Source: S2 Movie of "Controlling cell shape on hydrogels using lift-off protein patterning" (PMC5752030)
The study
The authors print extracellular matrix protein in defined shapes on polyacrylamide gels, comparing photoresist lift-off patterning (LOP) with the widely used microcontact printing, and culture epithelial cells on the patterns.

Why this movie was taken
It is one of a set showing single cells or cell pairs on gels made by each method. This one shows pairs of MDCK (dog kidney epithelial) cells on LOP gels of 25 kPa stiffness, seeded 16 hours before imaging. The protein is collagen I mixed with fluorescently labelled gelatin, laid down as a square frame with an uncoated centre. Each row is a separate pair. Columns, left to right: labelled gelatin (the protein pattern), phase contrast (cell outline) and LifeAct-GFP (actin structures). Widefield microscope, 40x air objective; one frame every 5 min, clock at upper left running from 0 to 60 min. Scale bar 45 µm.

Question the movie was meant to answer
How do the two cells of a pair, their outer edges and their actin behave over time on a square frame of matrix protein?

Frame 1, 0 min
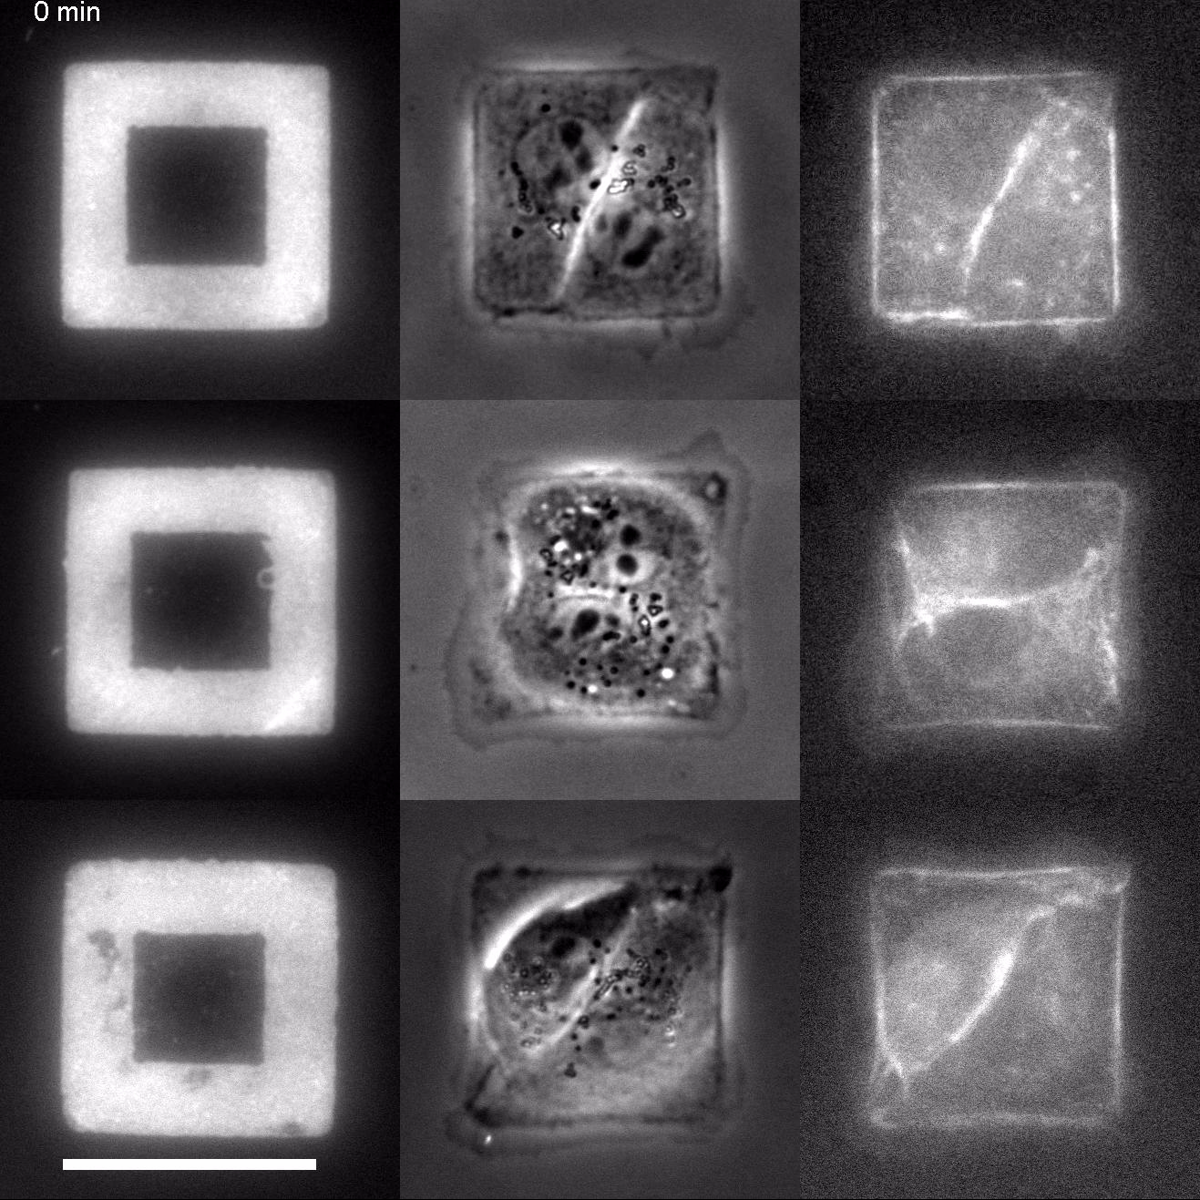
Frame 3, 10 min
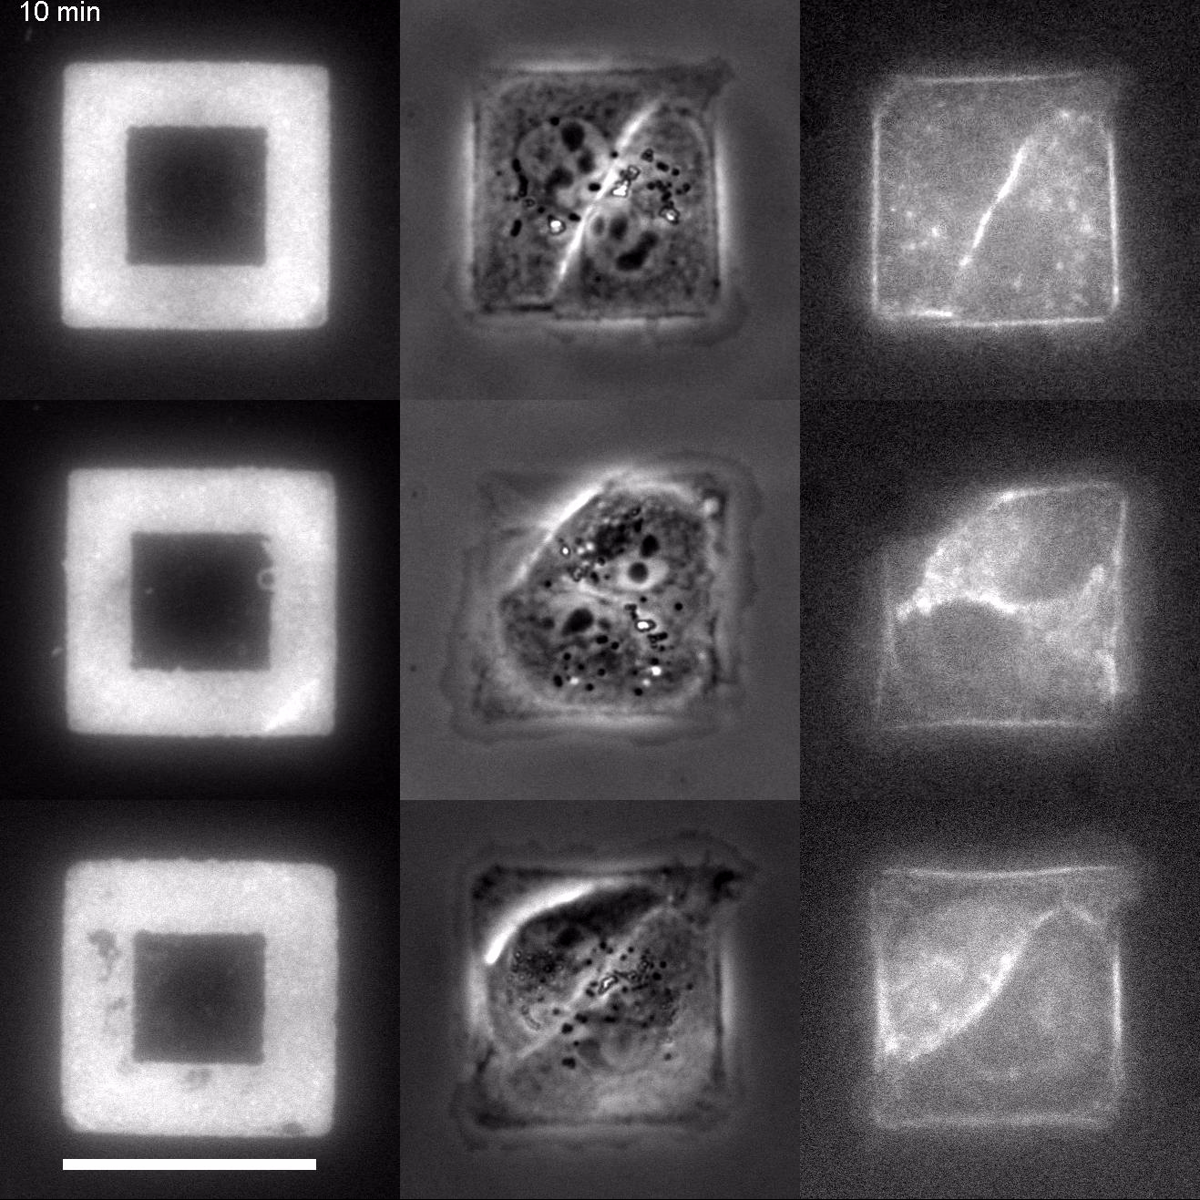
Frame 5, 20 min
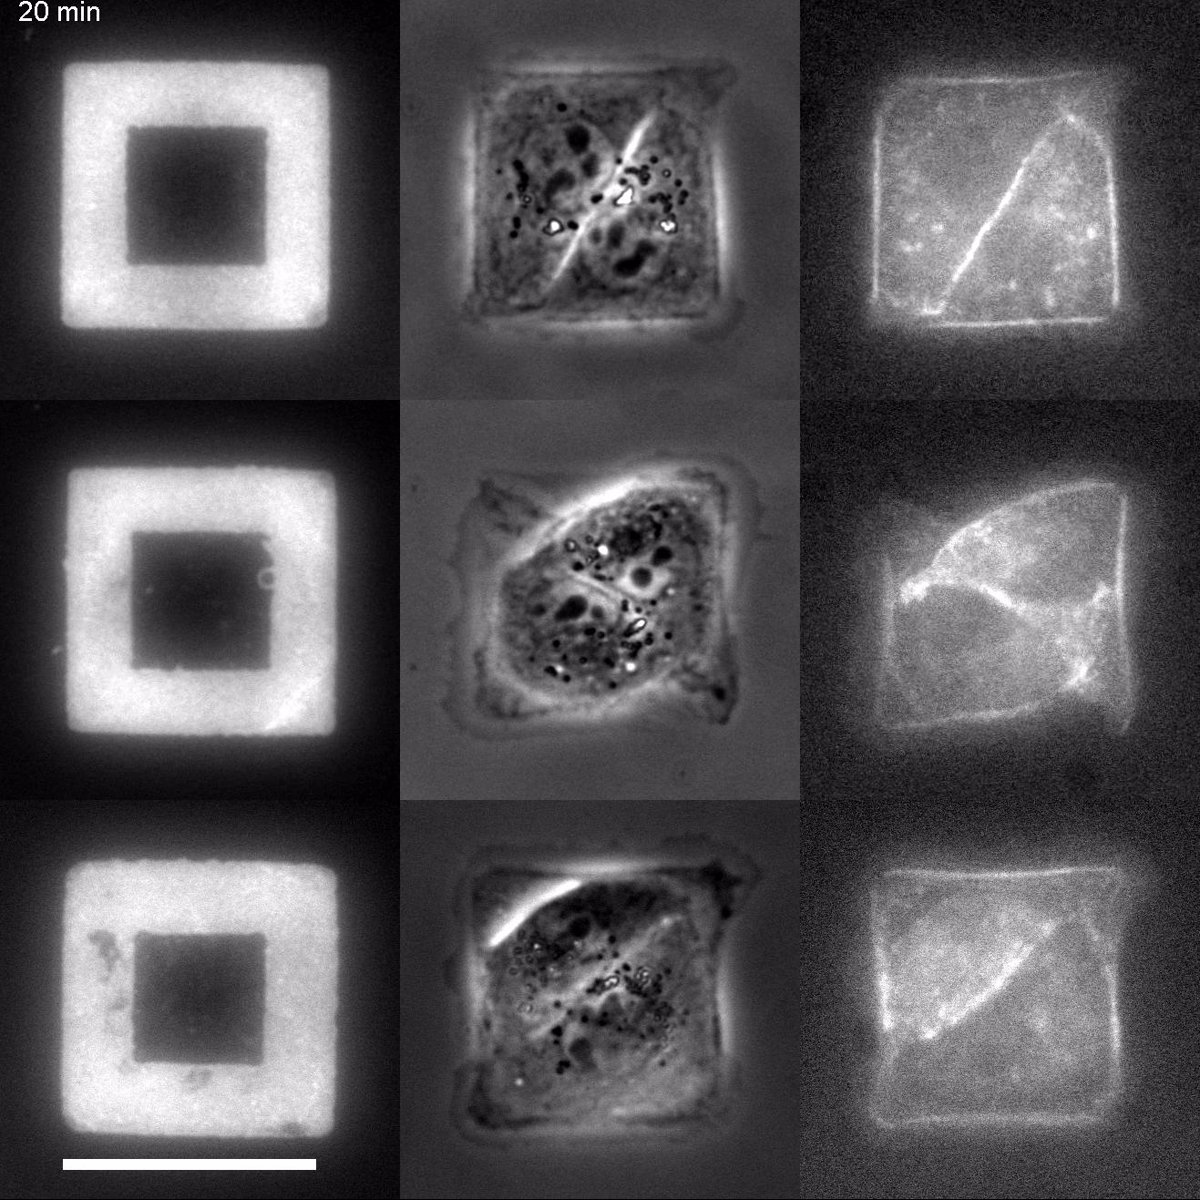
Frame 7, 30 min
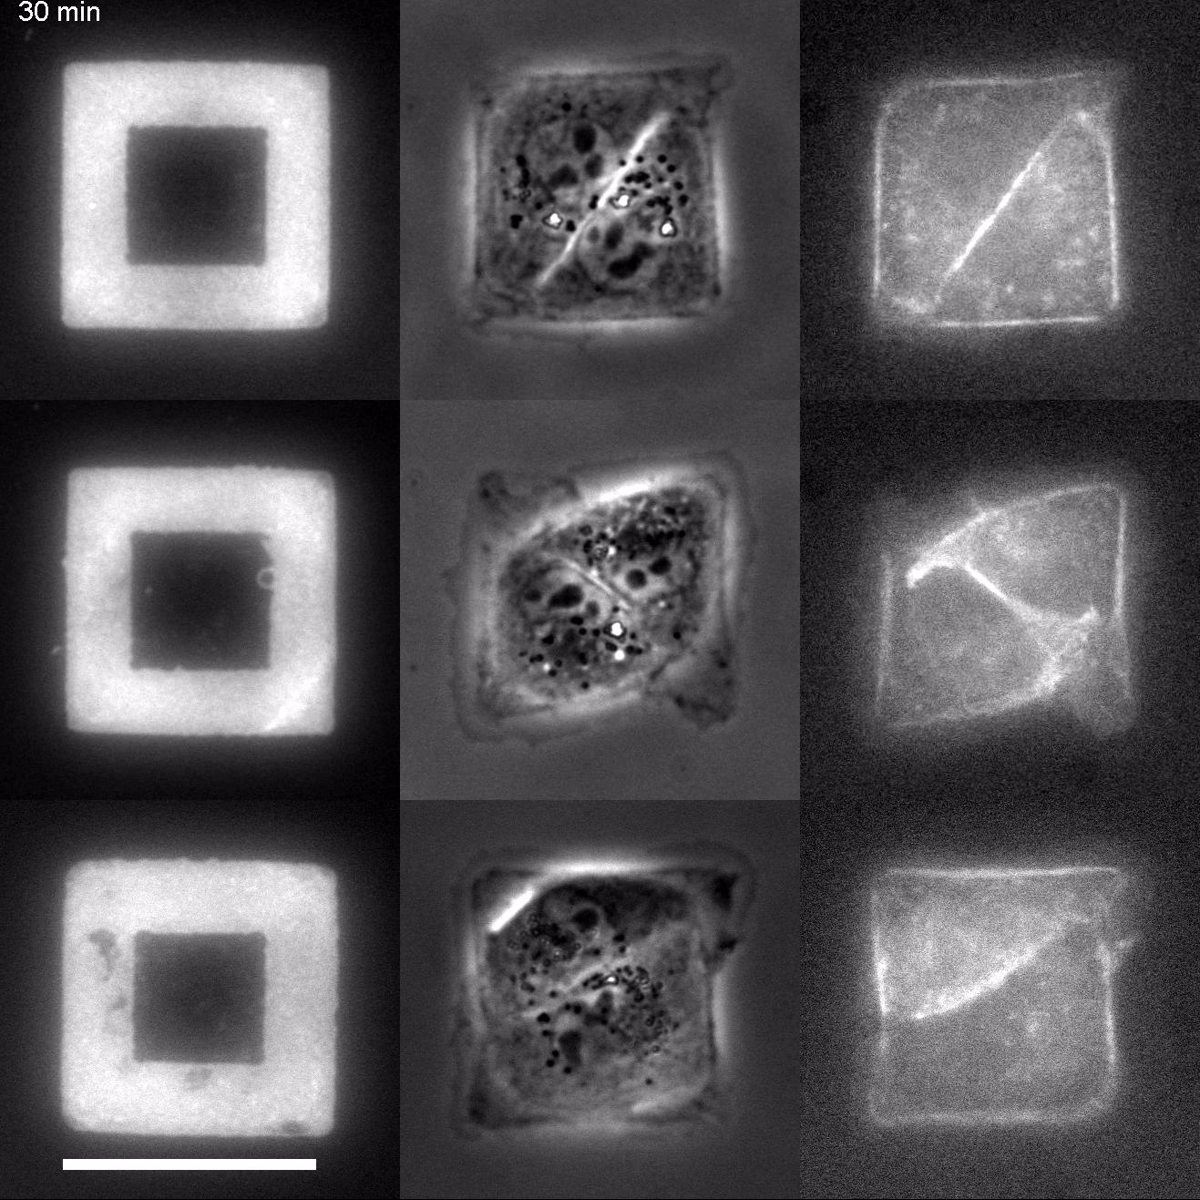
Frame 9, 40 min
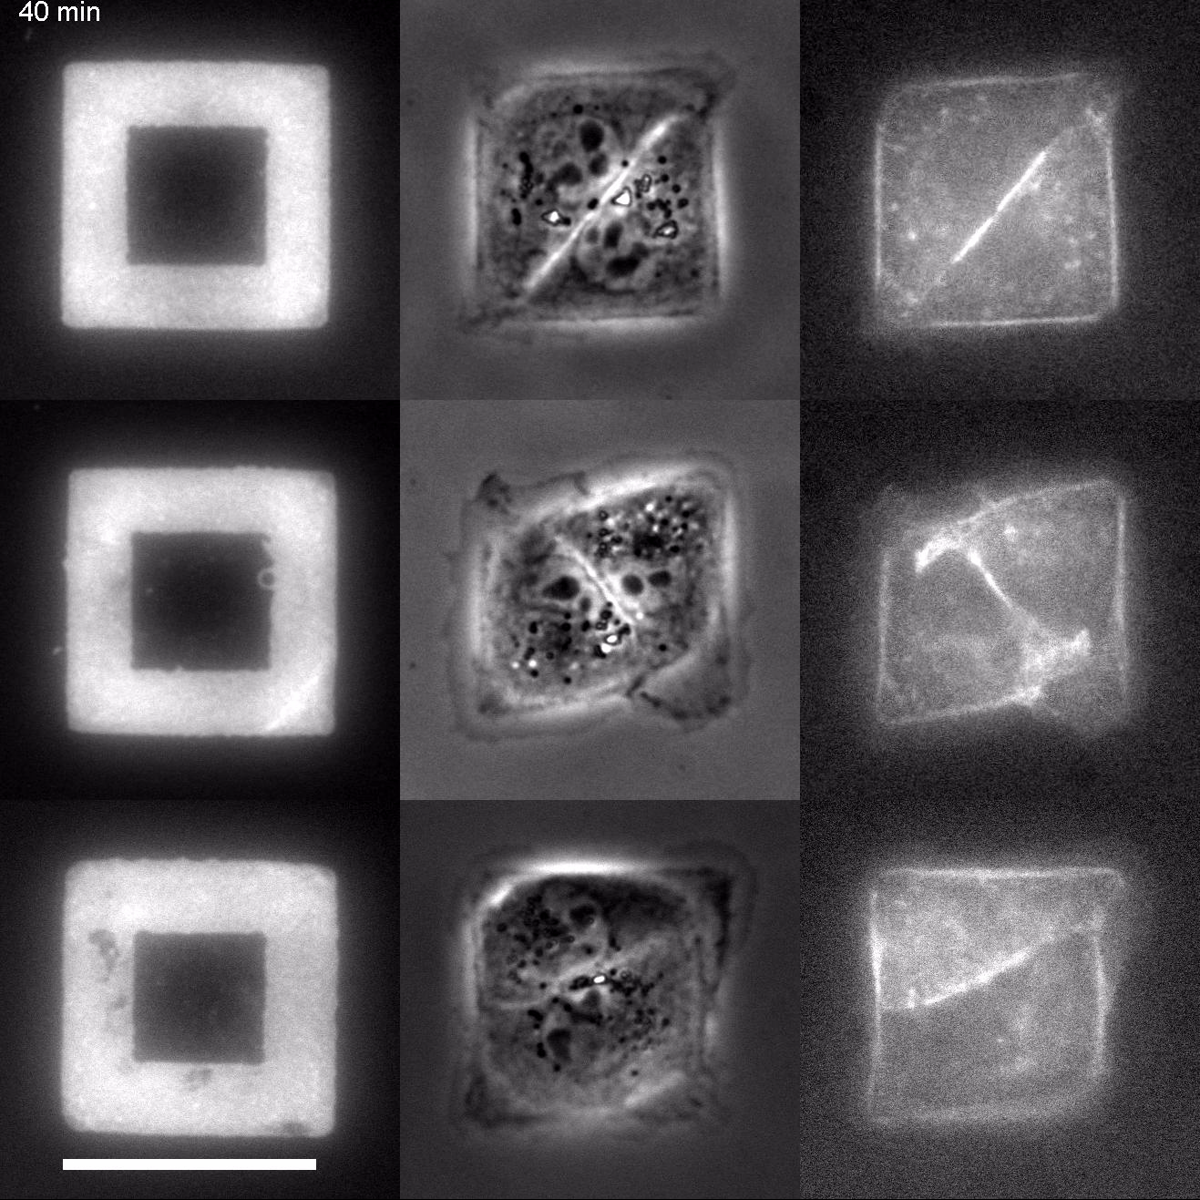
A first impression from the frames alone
The cells look head-to-tail polarised in the direction of turning from the first frame. Seen: at 0 min in the middle pair, the upper cell's granules lie to the left of its nucleus-like region and the lower cell's granules lie largely to the right of its own. Under clockwise turning, the nucleus therefore leads and the granules trail in both cells. The arrangement turns with the pair: by 60 min one granule cluster is above its nucleus and the other below. The bottom pair's upper cell also keeps its granules on the trailing (left) side, but its lower cell is less clear because its granules hug the contact. Established: in other work, cell doublets with point-symmetric polarity can rotate persistently. Inference: an internal polarity that predates the movie may set the direction of turning. The notes followed contacts and edges, not organelle order.

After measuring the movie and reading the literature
Granules trail the nucleus in turning cell pairs
In six of six kidney cell pairs turning on square protein patterns, four clockwise and two counterclockwise, the granules lay behind the nucleus relative to the turn when both cells were averaged (clearly so in 8 or 9 of 12 individual cells), but these movies cannot show whether this order causes the turning or results from it.

Do cell pairs that turn on a square carry an internal front and back matching the turn? One test cannot be made: whether such order comes before the turning. Cells had been on the gels for 16 hours and five of six pairs already turn between the first two frames; the sixth registers zero there, at low correlation.

What is seen is the following. In this movie all three pairs turn clockwise, by 23, 60 and 28.5 degrees in an hour. In the stamped-gel movie S4, top and bottom pairs turn counterclockwise (19 and 42.5 degrees in 70 min) and the middle one clockwise (26.5). I placed nuclei and contacts by hand, detected granules automatically, and measured how far the nucleus lies ahead of the granules along the turn. In this movie the lead at time zero is 6.6-10.2 micrometres in six of six cells, including the top pair, which the reader did not list. It is still there at the end (3.6-9.6), so the order is carried round with the pair.

S4 is the stronger test, since a fixed left-right arrangement would break the rule in counterclockwise pairs. Pair means stay positive in three of three S4 pairs, at 5.9, 2.8 and 4.6 micrometres initially. Overall six of six pair means are positive.

Several measurements weaken this. At time zero one cell in each S4 pair cannot be told from zero, so 8 or 9 of 12 cells are clear, and only two of four in the counterclockwise pairs. At the end nine of 12 are clear; the lower cell of this movie's bottom pair is not. Measured along the contact without an assumed centre, one cell is slightly negative at time zero, while six of six pair means hold. Permuting turning labels gives 1/15, the lowest value possible with so few pairs. Lead does not rank with turning rate (Spearman 0.20). Annotation was not blind.

So order and direction agree in these six pairs; cause is untested. Turning may leave the granules behind, or both may follow from lamella position. Granule identity is unknown.

The source paper reports that doublets rotate; nothing read there mentions direction or organelles. The nearest opened paper shows organelles changing side when myoblast chirality is reversed. What is left as new is front-rear order in turning pairs, mirrored with direction. Key doublet papers could not be read, so I rate it a new case of a known kind. Next: label nuclei and vesicles, film from first contact, and score many pairs blind.

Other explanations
Rivals 1 and 2 are alternative causes of the order; 3-5 are reasons it might not be real. The percentages are separate judgements.

1. Consequence, not cause: turning already under way leaves granules behind the nucleus, or both follow from lamella position. FOR: five of six pairs already turn in the first interval. AGAINST: no measurement here excludes it. About 60% as the account of the time-zero order.

2. Packing geometry or division history: nucleus takes one end of a half-square cell and granules the other; sister cells may inherit point symmetry. FOR: the two cells of a pair are not independent. AGAINST: does not by itself predict agreement with turning sense in 6 of 6 pairs. About 15%.

3. Chance plus non-blind annotation. FOR: six pairs, p = 1/15, three or four cells unclear at frame 1. AGAINST: 8 or 9 of 12 cells survive 8 px jitter and all six S2 cells are visible by eye or near the limit. About 20%.

4. Fixed left-right bias unrelated to direction. FOR: 4 of 6 pairs, including all three S2 pairs, turn clockwise. AGAINST: the order mirrors in 2 of 2 counterclockwise pairs, though only 2 of 4 of their cells are clear at frame 1. About 5-10%.

5. Image artefact (blobs on contact ridge or halo). FOR: some picks lie on the contact in S2 top and the halo in S4 bottom. AGAINST: no sign changed over three thresholds and two contact gaps. About 5%.

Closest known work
NEAREST OPENED: PMC10942803 (passages): in C2C12 myoblasts, lysosomes, Golgi and mitochondria lie to one side of the nucleus-centrosome axis and the side reverses when ring chirality is reversed by Latrunculin A. Same: organelle position goes with the sense of a chiral behaviour. Differs: left-right bias in labelled cells on rings and T shapes, not front-rear order in turning pairs. Left as new: nucleus ahead of granules in turning MDCK doublets, mirrored with direction (6 of 6 pair means).

PMC6527183 (passages opened): endothelial cell-centroid bias relative to the nucleus-centrosome axis; no turning pairs or granules in the passages read.

PMC9943890 (passages opened): T84 colonies rotate without confinement, very small ones do not; polarity models discussed; no organelle order in passages read.

PMC4686989 (abstract only): model where polarity aligning with velocity gives coherent rotation, consistent with rival 1.

PMC9179490 (abstract only): centrosome rearward of the nucleus in migrating Dictyostelium; similar order, other cell and organelle.

Polarity-driven doublet-rotation papers recalled from memory were not found by the searches and not read; one guessed id was not in the open collection.

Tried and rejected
Order preceding turning: cannot be tested.
Single-cell movies S1 and S3 as controls: viewed, not scored.
Fixed clockwise organelle bias: disfavoured by 2 of 2 counterclockwise pairs, not excluded.
Detector or contact-edge artefact: no sign changed over six settings.
Artefact of the assumed pair centre: centre-free projection keeps 6 of 6 pair means but turns one of 12 cells to -0.4 um at frame 1.
Lead against turning rate: no relation (Spearman 0.20 and 0.26).
Blind annotation: not done.

